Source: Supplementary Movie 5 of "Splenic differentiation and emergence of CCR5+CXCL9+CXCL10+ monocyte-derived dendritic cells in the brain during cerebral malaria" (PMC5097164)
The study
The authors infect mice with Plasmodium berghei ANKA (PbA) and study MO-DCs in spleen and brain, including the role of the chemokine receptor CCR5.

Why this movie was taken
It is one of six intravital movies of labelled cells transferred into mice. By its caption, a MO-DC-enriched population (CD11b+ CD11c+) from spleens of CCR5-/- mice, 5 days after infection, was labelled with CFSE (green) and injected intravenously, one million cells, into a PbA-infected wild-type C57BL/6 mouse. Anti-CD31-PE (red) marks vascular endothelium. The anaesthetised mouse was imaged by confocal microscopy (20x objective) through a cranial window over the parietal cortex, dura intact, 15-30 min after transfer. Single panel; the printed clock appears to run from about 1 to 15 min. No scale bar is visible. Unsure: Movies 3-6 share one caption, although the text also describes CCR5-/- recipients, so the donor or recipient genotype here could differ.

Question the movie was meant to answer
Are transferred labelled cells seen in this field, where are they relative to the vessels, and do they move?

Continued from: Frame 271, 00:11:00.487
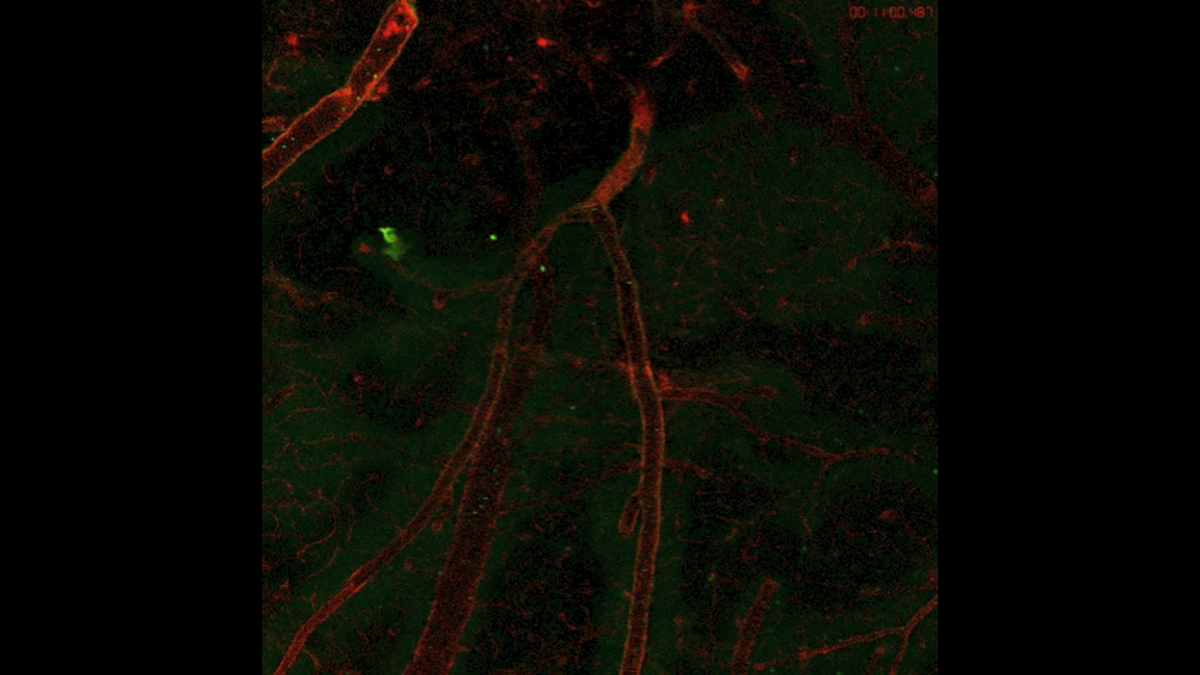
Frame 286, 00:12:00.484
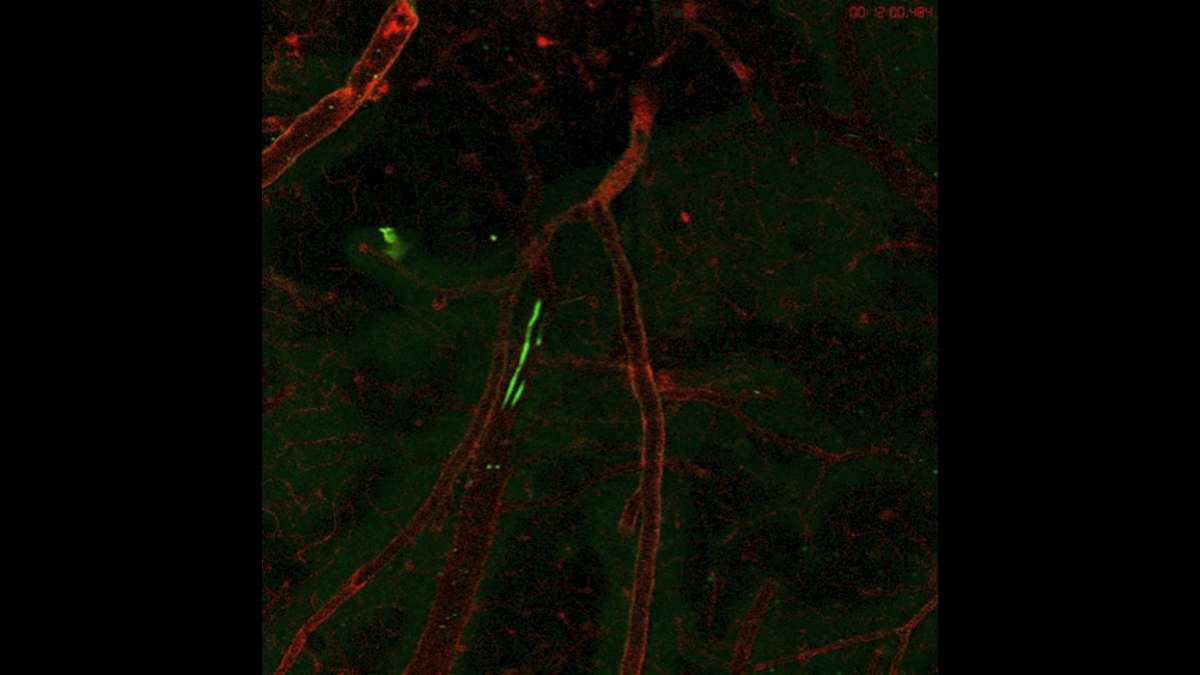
Several CFSE-labelled cells, probably including transferred MO-DCs, are now travelling through the wide, probably venous vessel close together in time. A long, bright, slightly wavy track runs down its lumen, with a shorter parallel track nearer the opposite wall and a small spot beside it, where there were only faint dashes a minute ago. The long track is more than fifteen times the length of the round spot, so it more likely records a cell, or several in file, moving roughly in step with the scan than one stretched body. Because it follows the vessel's course, it strengthens the same reading of the line at six minutes. Both tracks end at nearly the same level, so a shared change in flow or scanning may have cut them short. A pair of spots lies side by side farther along the vein, spaced about as far apart as the track ends; they may be the same two cells met again by the laser, but this is a guess. Rolling and free flow remain indistinguishable.

Thin streaks also follow two fine vessels on either side of the vein, one of them the side vessel that joins the left branch, suggesting passage there too. The compact spot at the vein's upper end has gone, so it did not lodge there. The round spot and irregular body persist, so lasting capture of arriving cells is still not evident.

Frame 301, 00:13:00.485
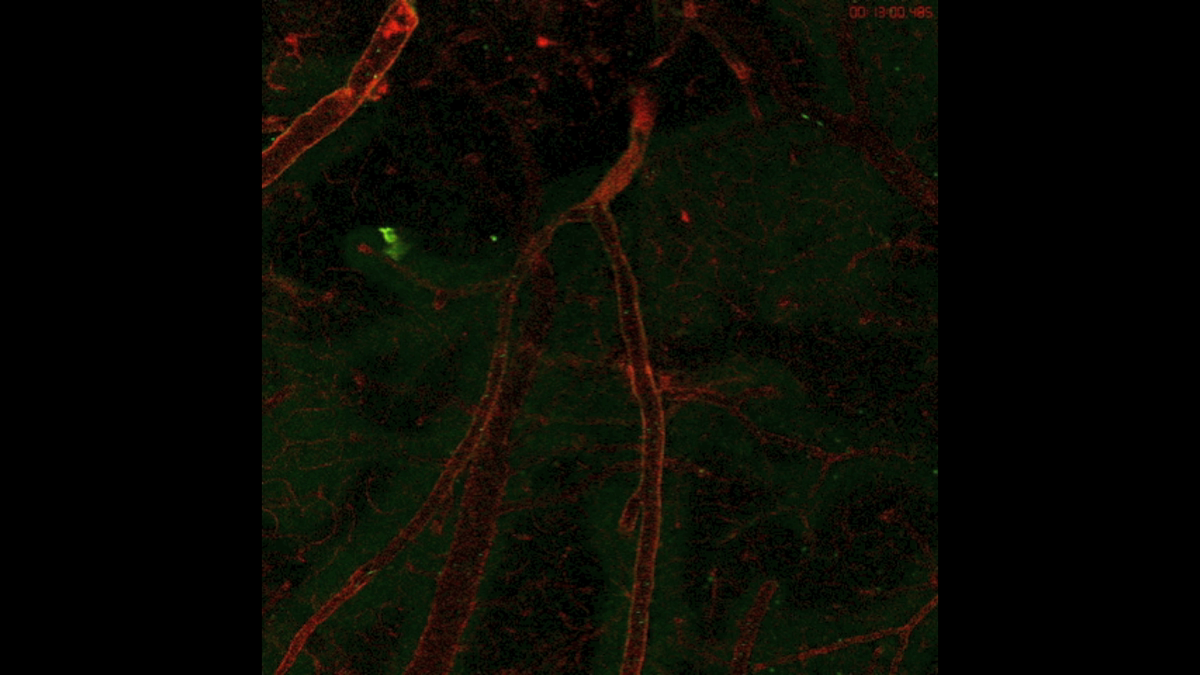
The burst of labelled material in the wide, probably venous vessel did not lead to retention. Both long CFSE tracks, the spot beside them and the pair of spots farther along have gone within a minute. The vein's weak CD31 signal around and beyond the lost tracks is about as strong as before, so the vessel stayed in the same plane and a shift in depth is a weak explanation. This favours cells in transit over a fibre that slipped out of view, although a slow cell that left within the minute is also possible. The thin streaks in the fine side vessels have gone as well.

Two short CFSE dashes have appeared at the edge of another wide, weakly CD31-labelled vessel, beyond the right branch, lined up roughly along its course. Two cells passing in file, or one caught on successive scan lines, would fit. Fainter specks dot the left and right branches. The round spot and irregular body persist, and no newly arrived cell has yet shown lasting arrest.

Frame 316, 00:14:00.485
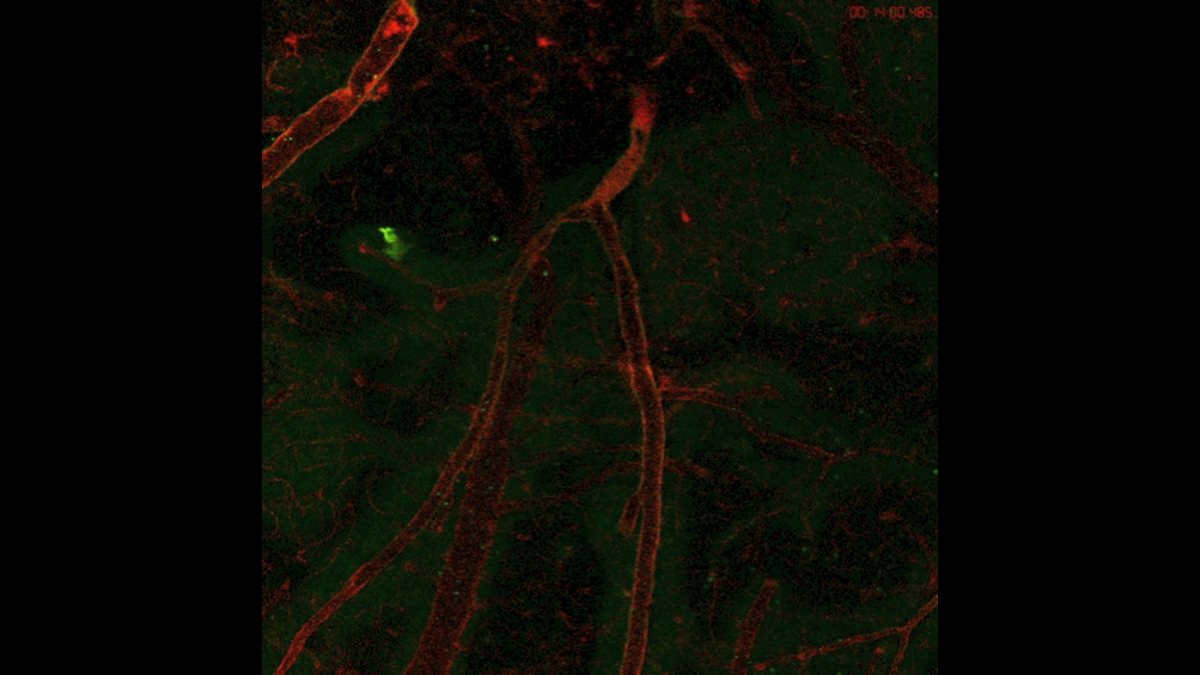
Labelled cells still seem to pass through these vessels without being held. The two CFSE dashes at the edge of the wide vessel beyond the right branch have gone within a minute, as expected of cells in transit.

A small compact spot now lies at the upper end of the wide, probably venous vessel, close to where one appeared at eleven minutes and where fainter ones lay earlier. A slow-flow or inflow site where cells briefly linger could explain the recurrence. The two brightest sit about one spot width apart, which is less expected of a fixed structure moving in and out of focus. No rod-shaped cell preceded this spot, so such spots do not need the tributary cell seen at ten minutes.

Several small specks now sit inside the strongly CD31-labelled vessel near where it leaves the field, possibly slowed cells or fragments. The round spot is not quite static: since eleven minutes it has dimmed by about a quarter, shrunk, and shifted by roughly half its own width, more than the vessels around it. Slow creep, perhaps in an unlabelled capillary, would fit, as would an object slipping out of the focal plane. The irregular body has kept its place and brightness.

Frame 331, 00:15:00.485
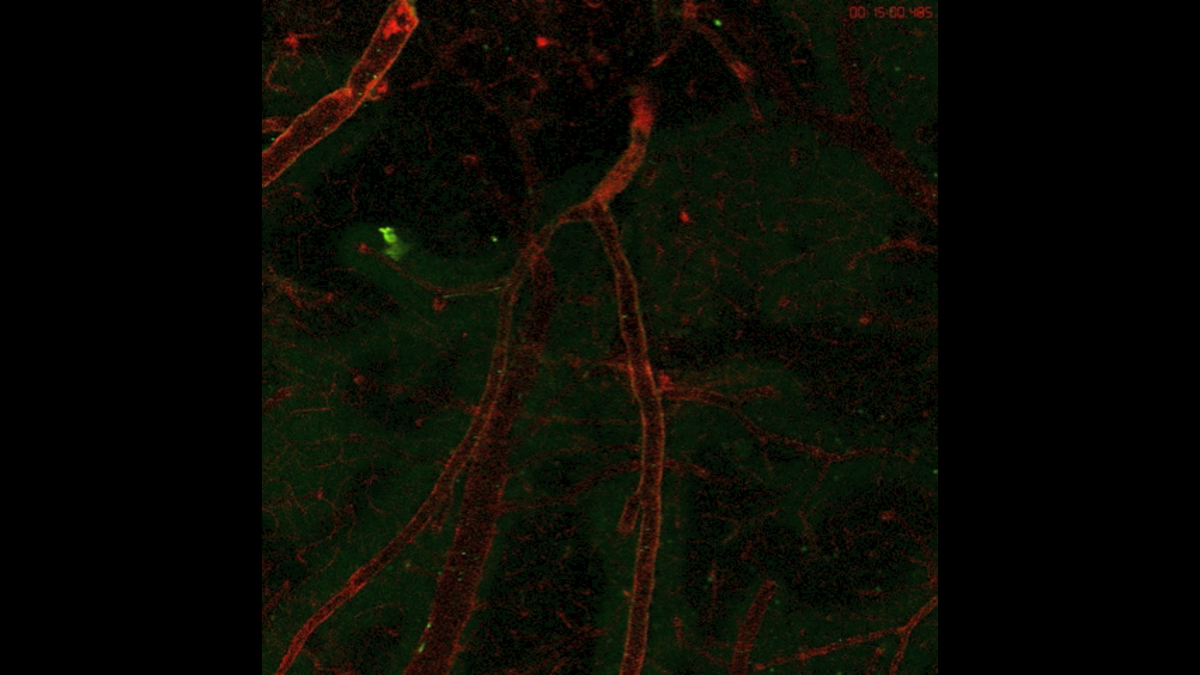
A CFSE-labelled cell has probably just passed through the fine side vessel that joins the left branch below the fork. A thin, broken streak now follows much of that vessel's course, where there was none a minute ago, and it is too long for one compact leukocyte. A shorter streak lay in the same vessel at twelve minutes and was gone at thirteen, so repeated passage fits better than a fibre brought into focus. Flow direction cannot be read from it.

The spot at the upper end of the wide, probably venous vessel has gone, so it shows no lasting arrest. Two short dashes lie farther along that vessel, on the same stretch of wall that the long line followed at six minutes. Cells may repeatedly travel close to the endothelium there, rolling or in slow flow. A bright compact spot beside a weakly labelled vessel beyond the trunk is new and may be a slowed cell.

The irregular body has not moved. The round spot has now shifted by about its own width since the first scan, half of it in the last four minutes; nearby vessels shifted less, but slow creep and sideways tissue drift are not fully separable. Across these minute-spaced views, labelled material turns over without clear accumulation; without a CCR5-sufficient comparison here, that cannot be attributed to CCR5 loss.

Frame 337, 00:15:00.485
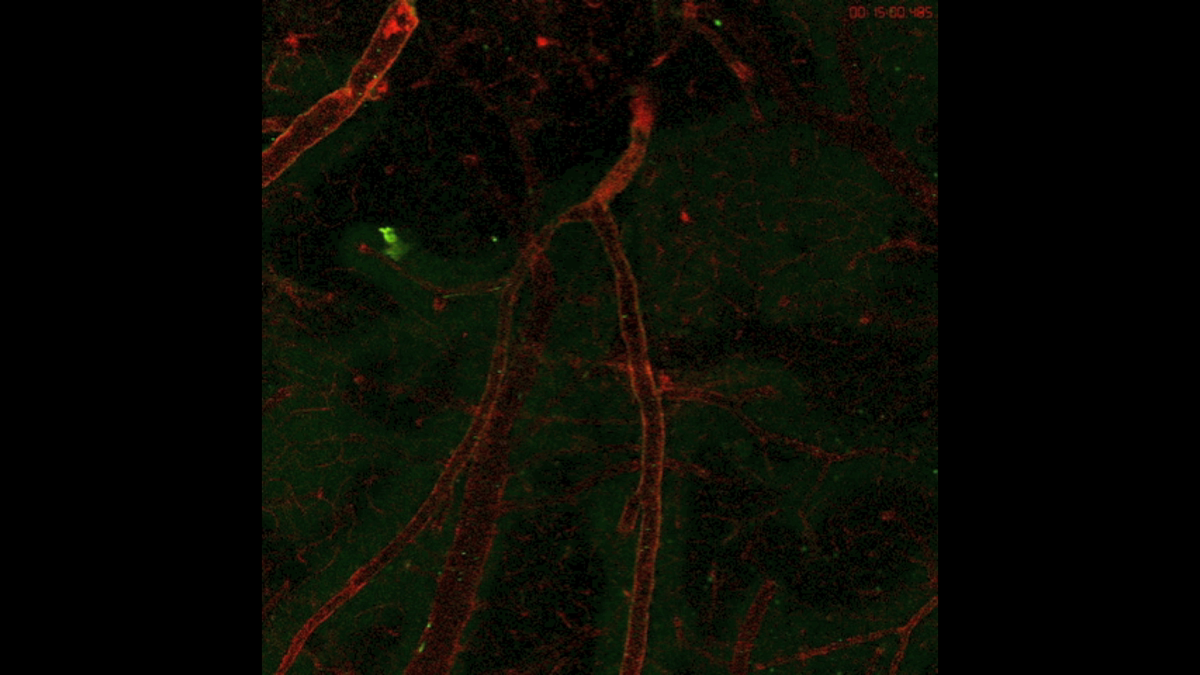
The labelled cells and vessels cannot be said to have done anything new here: the clock still reads 15:00.485 and the same scan is being shown again, so no biological time has passed. The CFSE streak in the fine side vessel, the dashes on the wall of the wide, probably venous vessel and the compact spot beyond the trunk are all unchanged, but this is not evidence that those cells have arrested. Whether any of them stays would need a later scan.

The reading therefore rests on the earlier minute-spaced views. Most of the bright signals in and along the vessels were replaced between scans, which fits transit or brief contact with the CD31-labelled endothelium. What persisted throughout was the irregular body, the slowly shifting round spot, three small specks in or beside the strongly labelled vessel, and some faint specks scattered in the tissue. None of these is clearly a transferred cell.

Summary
Brain-surface vessels carry leukocytes over an endothelium that can slow, hold or release them. In PbA-infected mice, monocytes are known to roll along and adhere to brain venules (PMC4102563). Here CD31 outlines a stable network: a forked trunk, a wide, probably venous vessel with a small tributary, and finer branches. From 1 to 15 min, CFSE signals that came and went averaged about five per scan, and almost none (about 1 in 70) was still at its site a minute later. A long line along the wide vessel's wall at 6 min was gone at 7, a rod-shaped body in the tributary at 10 min was gone at 11, and long tracks in the wide vessel at 12 min were gone at 13. Streaks followed a fine side vessel at 12 and 15 min. A two-part streak on the left branch appeared at the same site at 1 and 3 min but not at 2 or 4. The CD31 pattern changed only gradually, so sudden focus jumps are a weak explanation for this turnover, which fits transit or brief tethering. An irregular body, three small specks in or beside the strongly labelled vessel and some faint tissue specks persisted in place. A round spot also persisted, but shifted slowly and dimmed late. Labelled cells did not visibly accumulate.

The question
Partly answered. CFSE-labelled signals are present but sparse, and not every one is certainly a transferred cell. Many lie within or along CD31-outlined vessels (1, 6, 9, 10, 12 and 15 min), although a single plane cannot separate luminal from perivascular cells. Their replacement between scans suggests movement in blood, but no cell can be followed from scan to scan. Monocytes rolling at the 6-23 µm/s reported in PbA-infected mice (PMC4102563) would travel about 0.4-1.4 mm between these scans, so speed, direction and rolling are unresolved. Adhesion lasting minutes would show, and no new arrival shows it. The title card names CCR5-knockout donor cells in an infected wild-type host, which settles the labelled genotype, but this movie alone cannot show whether CCR5 matters. In the companion movies, brief signals were more frequent in the two wild-type-donor fields (about 40 and 85 per scan) than here or in another knockout-donor field (about 14), but a third knockout-donor field had about 50, mixed with many static specks. These are different fields, and Supplementary Movie 4 is the same recording as this one, so it is not an independent repeat.

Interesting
1. The two brightest lasting objects behave differently. The irregular body did not move for 14 minutes and could be an autofluorescent perivascular or meningeal macrophage, or a cell lodged before imaging. The round spot shifted by about its own width, half of that after 11 min, while shrinking and dimming. It may be creeping in an unlabelled capillary or slipping out of the focal plane, and local tissue drift adds some of the shift. Imaging before transfer, spectral separation, macrophage staining and focal stacks would separate these.

2. Long CFSE lines may record cells moving roughly in step with the scan. The line at 6 min and two dashes at 15 min lie on the same stretch of the wide vessel's wall, so cells may repeatedly pass close to the endothelium there. I am moderately confident of motion but not of rolling. Fast line scans with a plasma tracer, with and without selectin or integrin blockade, would test this.

3. The rod seen only at 10 min lies in a weakly CD31-labelled tributary about three times its width, aligned with it, so it was probably a slow or briefly tethered cell rather than one plugging a capillary. A spot then appeared where the tributary leads into the vein, and others appeared near there in several scans. Whether cells linger at this inlet is a guess; rapid volumetric imaging with a plasma tracer would show their paths and the local flow.

